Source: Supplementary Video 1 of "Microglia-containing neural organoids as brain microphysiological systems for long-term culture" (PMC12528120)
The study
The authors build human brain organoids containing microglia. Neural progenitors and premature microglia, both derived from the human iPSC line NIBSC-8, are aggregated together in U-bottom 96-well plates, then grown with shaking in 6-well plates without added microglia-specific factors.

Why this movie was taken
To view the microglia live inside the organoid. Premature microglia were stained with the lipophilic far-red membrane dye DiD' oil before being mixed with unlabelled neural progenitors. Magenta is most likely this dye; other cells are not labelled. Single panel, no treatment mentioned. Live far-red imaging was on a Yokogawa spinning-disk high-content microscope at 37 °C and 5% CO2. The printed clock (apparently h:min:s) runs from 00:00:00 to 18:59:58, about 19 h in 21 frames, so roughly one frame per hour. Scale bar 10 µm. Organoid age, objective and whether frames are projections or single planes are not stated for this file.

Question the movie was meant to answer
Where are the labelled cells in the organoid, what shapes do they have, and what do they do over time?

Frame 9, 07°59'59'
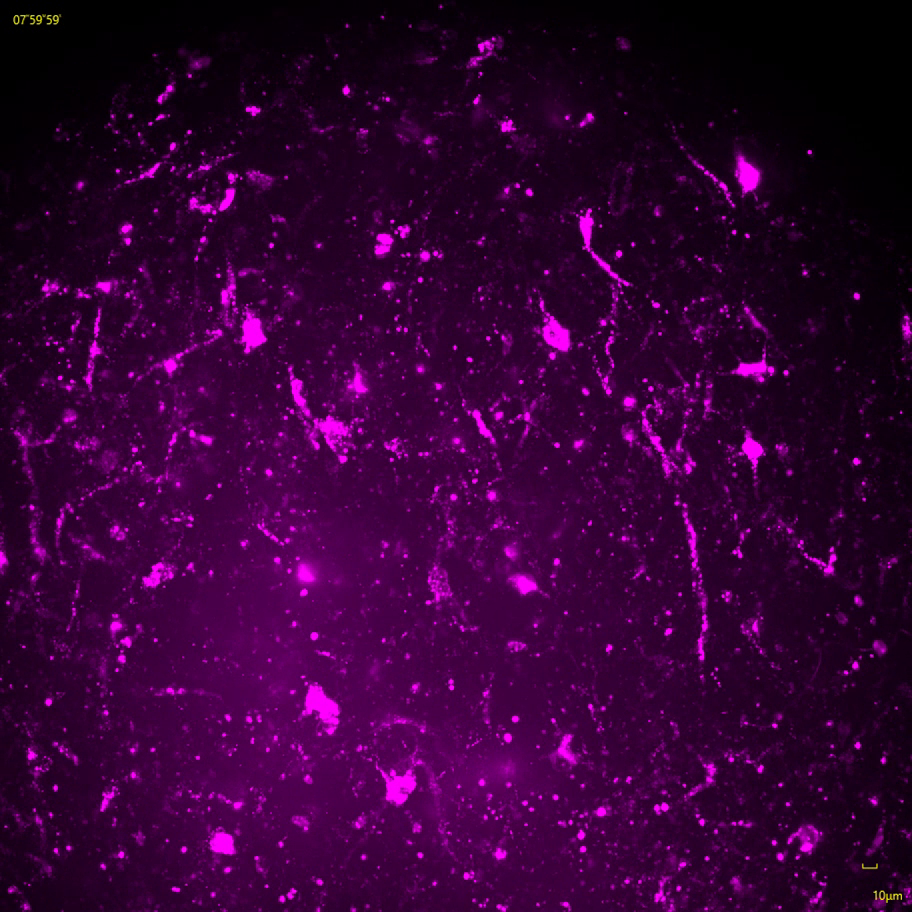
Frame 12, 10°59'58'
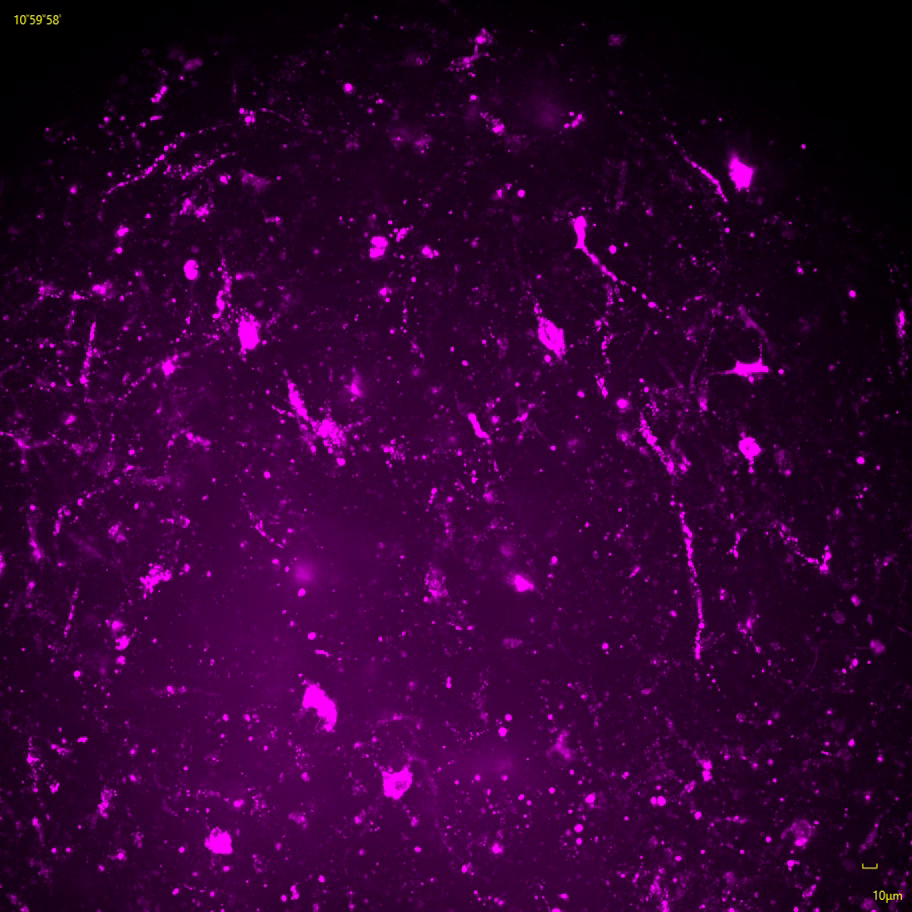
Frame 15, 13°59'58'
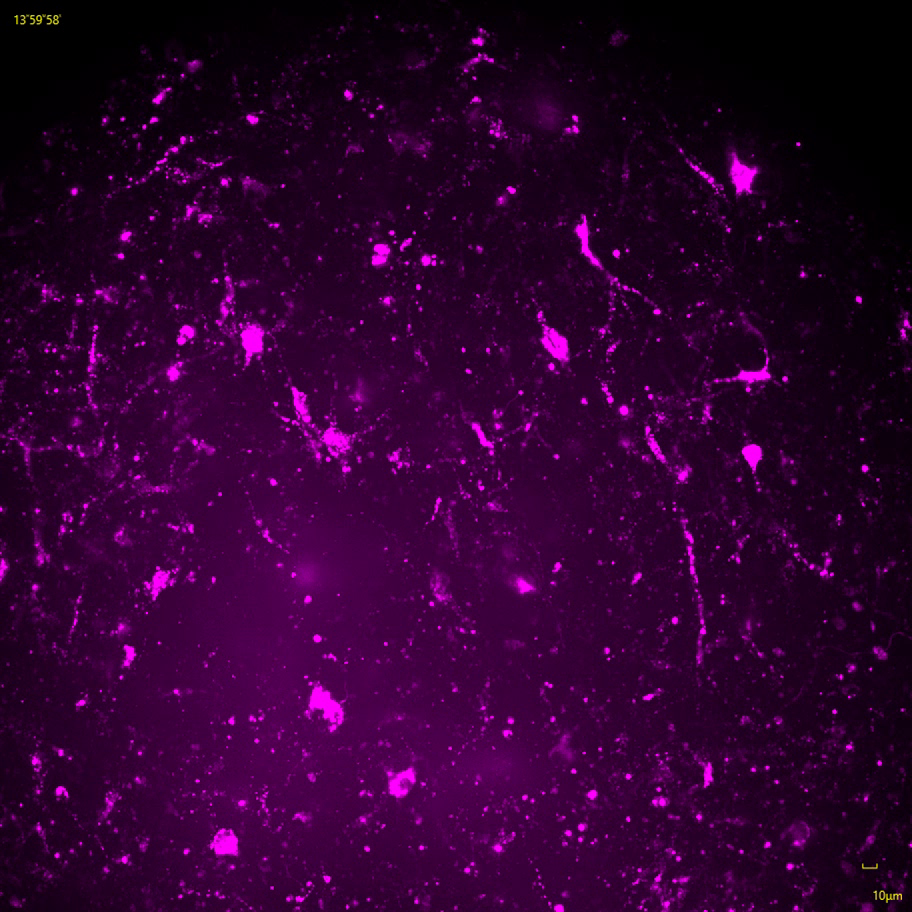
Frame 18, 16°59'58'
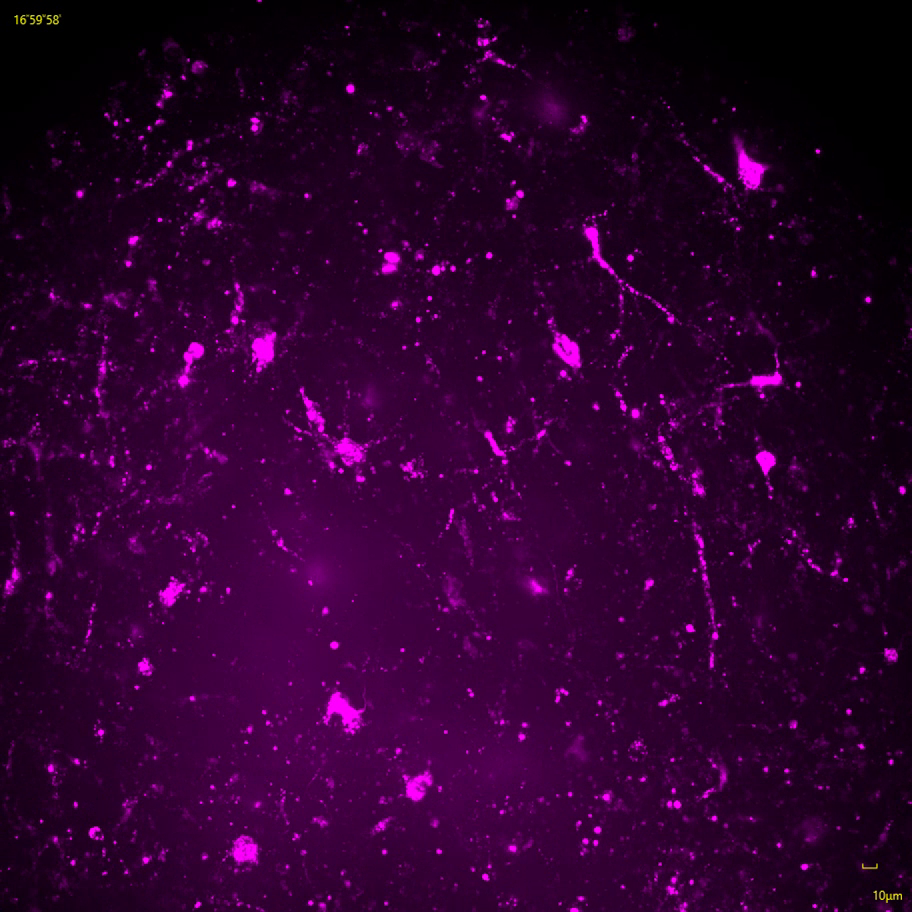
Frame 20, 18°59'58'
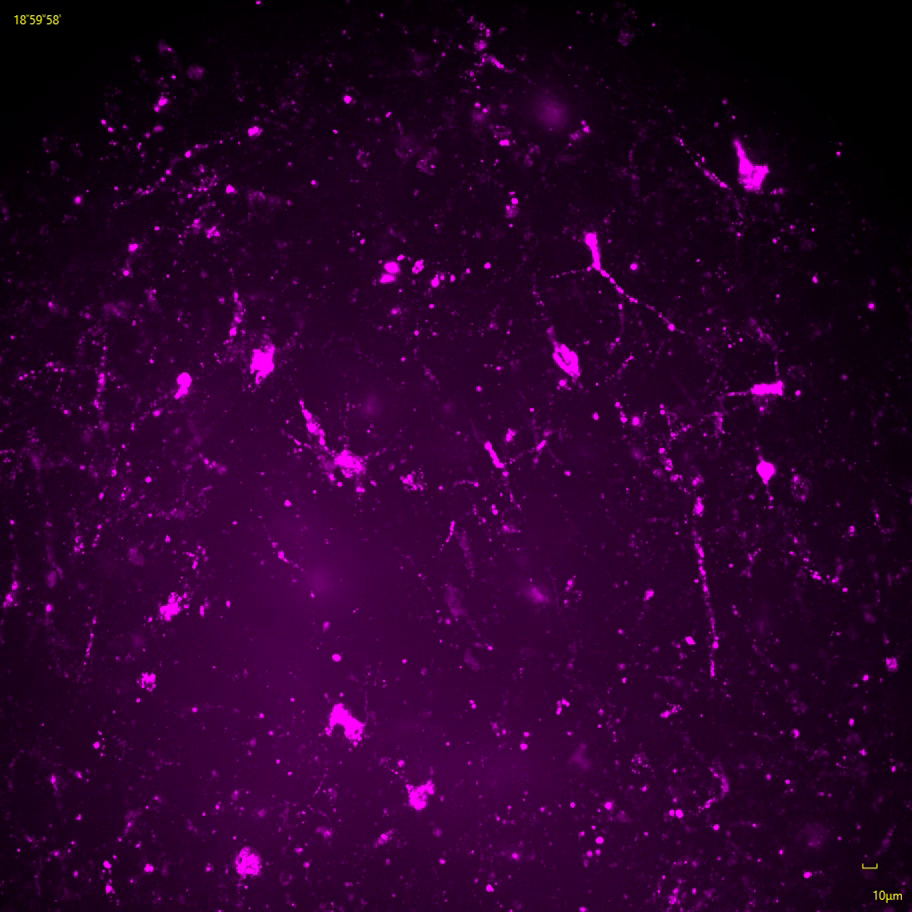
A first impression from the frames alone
Crawling cell stops at, bridges to and lands on the bulb left by a fading beaded fibre. Seen: the small target body sits on a beaded fibre that runs toward the anchored bright cell in the early frames. The fibre looks clearly weaker from about frames 9 to 12, while the body stays bright. The crawling cell arrives later, pauses about 20 µm short (frames 15-17), joins the body by a taper (frame 18) and lies on it (frames 19-20). Known: microglia can move toward damaged processes and take up fragments. Inference: the fibre was degenerating or retracting, and its remnant bulb attracted or stopped the cell. Chance meeting, overlap in depth and focal fading of the fibre remain possible. The notes describe the meeting but not the earlier fading of the fibre.

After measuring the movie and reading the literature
Crawling labelled cell docks beside a broken fibre
In one event in one human brain organoid, the only clearly far-travelling dye-labelled cell crept about 200 µm, nearly stopped about 12 µm from a small labelled body whose fibre had already faded first in its middle, then bridged to the body and settled on it; what drew or stopped it is untested.

What cannot be tested comes first. Cause needs depth, markers for death and lysosomes, known cell identities and several crawling cells. This paper has one movie, hourly frames, one dye and one cell that travelled far (1 event).

Microglia crawl through young brain tissue, touch other cells and may take up damaged pieces. The first reader described such a cell landing on the bulb left by a fading beaded fibre. The sequence is real in projection. The fibre lost most of its contrast, from 120-141 in frames 1-4 to 45 at frame 13 and 17 at frame 20. A closer test corrected my first view of how. The middle went first, by frames 8-10; the part beside the body followed at 12-13; a knob at the far end lasted to 14-15. That looks more like a break than a process pulled in from its tip, although a middle section tilting out of focus could do the same. Most neighbours kept their signal to frame 13, one X-shaped neighbour did not, and about a quarter of similarly bright spots faded as much. The fade is therefore genuine but ordinary for this movie.

The cell closed from 211 µm to 23 µm, nearly stood still with about 12 µm between edges, bridged at frame 18 and merged by frame 19. Three of its 18 hourly steps were under 5 µm, all beside this body. It had passed smaller bright things without such a stop. The merged outline was smaller than the two before, which fits overlap or early uptake.

The proposed cause is not shown. The cell was already aimed within 3-6 degrees of the body at frames 4-6, when the fibre was still bright. The body was better aligned than every other candidate in 7 of 12 steps, and not in 5. A faint track near the fibre and a beaded streak ahead of the cell offer simple guidance as an alternative. Random paths of the same length meet a bright body in 42% of trials. The fibre continues past the body, and its outer arm brightened for a time, so 'left-over bulb' is not established.

The source paper reports migrating microglia from this recording but not this event; its snapshot in Fig. S3B could not be opened. Pausing with long body contact is known from reactive microglia in mouse slices. Related dyes spread to other cells and label dead ones, so both partners may be something else.

The description stands; attraction to a remnant remains untested. I rate it a single new case of a known behaviour. Frequent z-stacks with separate cell and lysosome reporters would decide.

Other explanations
1. Fibre fragments, its remnant attracts the cell and starts to be taken up: about 25%. For: middle-first gap with both ends left, as in breakage; beads; fade precedes arrival; merged area below the sum, halo lost; 3 of 3 near-stops beside the body; target was better aligned with the heading than all 5-11 other bodies in 7 of 12 steps. Against: aim precedes most of the fade; target was not the best aligned in 5 of 12 steps; the outer arm brightens; smaller area may be overlap.
2. Chance meeting or depth overlap: about 20%. For: random straight 330-px paths meet a bright body in 42% of trials, 110-px paths in 14%. Against: slowing, taper, staying. The cell passed other bright things at 7-16 µm centre-to-edge at f5-10 without a step under 9 µm, but most of these were smaller (24-55 px).
3. Focus or bleaching alone makes the fade: about 5%. A tilted fibre whose middle moves out of plane would also give a middle-first gap, and is not excluded; constant width and steady neighbours speak against it.
Process withdrawal by a living small cell, my earlier favourite, is weakened: withdrawal should empty the far end first, and it did not.

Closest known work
Nearest: PMC12782555 (opened): mobile reactive microglia in prion-infected mouse slices pause and make body-to-body contacts for minutes to hours with reversible envelopment. Same: migrate, pause, contact. Differs: diseased mouse tissue, identified neurons, minute-scale imaging. Left as new: only one instance in a human organoid, with a fibre fading beforehand. PMC4553390 (opened): zebrafish microglia move to an ablated neuron and take up remnants, at 1.5-2.7 µm/min; differs in deliberate injury and speed. PMC3398896 (opened): migrating microglia engulf injured neurons in slices. PMC9674339 (opened): branch-mediated engulfment. PMC9592609 (opened): microglia engulf microglial debris in vitro, almost never in vivo. PMC10353338 (opened): related dye DiI transfers to unlabelled cells and marks dead ones. PMC9314680 (opened in part): midbrain organoids with microglia; passages read describe live imaging of plated cells.

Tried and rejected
Fading from far end inward: rejected by a check, against my earlier reading of a check. Global bleaching or splicing: rejected. Defocus with blur: not supported. Fade unique to this fibre: rejected. Body as terminal stump: not supported, the fibre continues past it. Fade as trigger of the approach: not supported by timing, as aim came first. Other long-travelling cells as repeats: none found; one automatic 64 µm track was a link that jumped to the crawler and was discarded.

